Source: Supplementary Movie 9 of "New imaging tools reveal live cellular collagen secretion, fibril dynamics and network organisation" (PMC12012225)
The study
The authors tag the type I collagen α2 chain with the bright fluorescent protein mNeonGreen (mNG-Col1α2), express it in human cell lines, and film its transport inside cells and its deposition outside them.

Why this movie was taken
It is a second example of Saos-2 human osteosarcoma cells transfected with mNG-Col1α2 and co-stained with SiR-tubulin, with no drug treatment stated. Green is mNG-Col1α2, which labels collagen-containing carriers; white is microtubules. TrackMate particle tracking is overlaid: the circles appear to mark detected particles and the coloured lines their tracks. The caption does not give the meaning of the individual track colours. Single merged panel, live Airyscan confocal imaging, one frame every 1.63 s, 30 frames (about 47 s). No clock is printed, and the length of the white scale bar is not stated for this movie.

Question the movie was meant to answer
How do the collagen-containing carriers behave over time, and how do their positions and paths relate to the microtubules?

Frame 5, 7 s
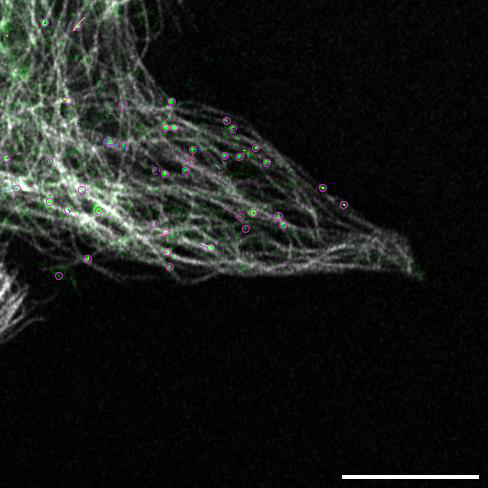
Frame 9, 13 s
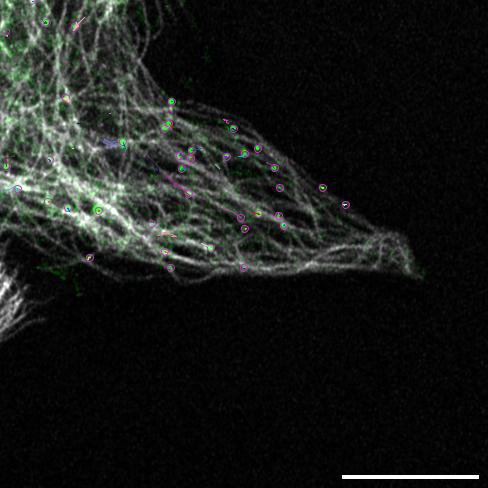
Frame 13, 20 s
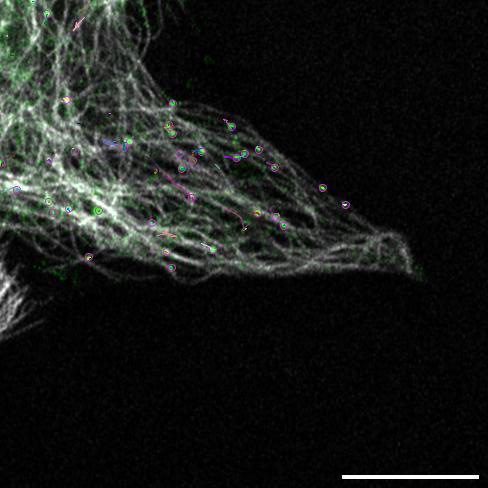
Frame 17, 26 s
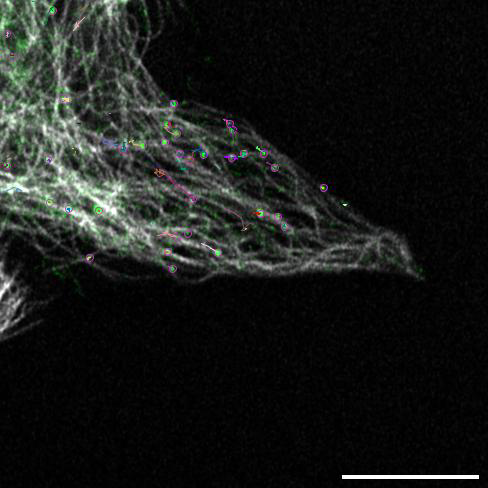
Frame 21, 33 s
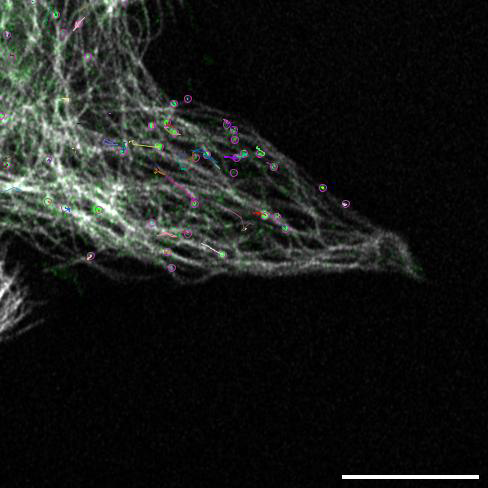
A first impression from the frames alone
Carriers arriving from both directions gather in one small patch of the protrusion. Seen: at the start this patch holds about two bright mNG-Col1α2 puncta. The first fast inward runner stops there by 7 s. The second, arriving on a differently angled path, stops beside it by 28-31 s. The outward runner that left the pair near the cell body stops at its inner edge by 29 s. At the end about five bright puncta lie there and none has clearly left. The notes describe these stops separately and do not say that they share a destination. Inference: the patch could be a capture site such as an ERGIC-like or endosomal cluster, a microtubule crossing, or ER that tethers carriers. If so, stopping place is set by location as well as by motors detaching at random. Chance is a serious alternative, because only three arrivals are involved and the patch was picked out afterwards.

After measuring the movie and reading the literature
Collagen carriers stopping close together fits chance
In one cell, three of three retraced collagen carriers stopped or slowed within a roughly 3-micrometre-wide area of a protrusion, but they ended 1 to 1.6 micrometres apart, one carrier of the first pair moved away, and chance grouping cannot be told from a weak local preference.

The question is whether three collagen carriers in one Saos-2 protrusion were gathered by a local site. First, what is lacking: three arrivals in one cell, no compartment marker, no depth, and no reliable measure of stop-site clustering in other Saos-2 movies.

The arrivals are seen, 3 of 3. Two carriers run inward at 0.7-0.95 µm/s and halt at 7 s and 28 s; a third moves outward and slows by 29 s (scale assumed). The field does not drift. About two puncta become about five within 1.9 µm.

The picture of a tight gathering is weaker. Only one of three stopped beside another carrier; the others ended 1.0-1.6 µm from the core. A member of the first pair, which one is unknown, moved outward from 18 s, returned, and settled about 1.5 µm from its partner by 39 s, so 'none has clearly left' overstates the case. Both inward carriers had passed 0.5-0.6 µm from other resident puncta without stopping.

Grouping like this is not rare. With 17-20 random points, the fullest 1.7-µm circle holds five or more in 11-21% of draws. The three stops are closer than random points on their own paths, with P of 0.09-0.12 before correcting for choosing the patch afterwards.

Evidence from other cells does not settle it. My first HT1080 test seemed to show fewer neighbours at stops, but it counted each runner's own start and is withdrawn. Corrected, stops have no clear excess over the path (0.13 neighbours, 95% -0.19 to 0.47, n=51), yet they lie above synthetic random stops (-0.36), a null that is not well matched; a looser analysis found an excess. Stop-stop pairs were at chance. In Saos-2 movies 8 and 10 some tests gave an excess near stops, but run starts did too, and shuffled frames also made false runs, so linking errors are too large to judge. Colchicine nearly abolished detected runs, 4 against 147.

I therefore prefer independent run-and-pause movement, possibly pausing at crossings as shown for endolysosomes. Collagen X secretion hotspots near adhesions are known, but nothing here marks an adhesion and two arrivals moved inward. The paper prints a late frame of this movie in Fig. 4B without analysing stops, and plots clustered burst sites and pre-fusion stationary time only for HT1080. A weak local preference remains possible; a capture site is not shown.

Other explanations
1) Pauses at microtubule crossings, grouped because crossings are (about 15%): known for endolysosomes (PMC5482975); filaments cross throughout this protrusion and individual crossings are not resolved, so untested. 2) A specific capture site: ERGIC, endosome cluster, ER tether or adhesion-linked secretion hotspot (about 8%): hotspots beside focal adhesions are known for collagen X (PMC6605799); here no marker is shown, two of three arrivals are inward and one carrier moved away, but weak attraction is not excluded. 3) Artefact (about 2%): drift and bleaching do not make these runs; blocky colour and overlay paint blur faint puncta and partly hide the core late. Depth cannot be judged in one plane; markers, z-stacks and longer overlay-free Saos-2 movies do not exist here.

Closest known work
PMC5482975 (opened), nearest: endolysosomes pause, pass, switch or reverse at tight microtubule intersections, with pauses about 6 s. Same: run-pause behaviour tied to microtubule layout. Differs: other cargo, crossings resolved. PMC6605799 (opened): collagen X and other cargo secreted at hotspots near focal adhesions. Differs: outward exocytosis, not two-way arrivals. Not opened, search only: PMC12937800 (pause-and-run dynamics), PMC7360120 (ELKS1 capture of Rab6 cargo), PMC10511052 and PMC11930776 (procollagen IV and X carriers). What is left as new is only three collagen carriers of one cell stopping in a small area, which chance can produce.

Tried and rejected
Withdrawn: the first HT1080 neighbour test and its apparent depletion at stops, because own start positions were counted; its faked-capture sensitivity check fails with it. Withdrawn: the net rise '1 to 5', which depends on a boundary. Ring detection for the overlay missed many circles. Movie 7 tracking gave no stops; movie 8 was first run with a misread scale bar and then at 10 µm/190 px (assumed). Saos-2 neighbour tests rejected either way because frame-shuffled movies still produce 28-70 'runs'. The synthetic carriers use random directions and starts in dense areas, so they do not match real paths.

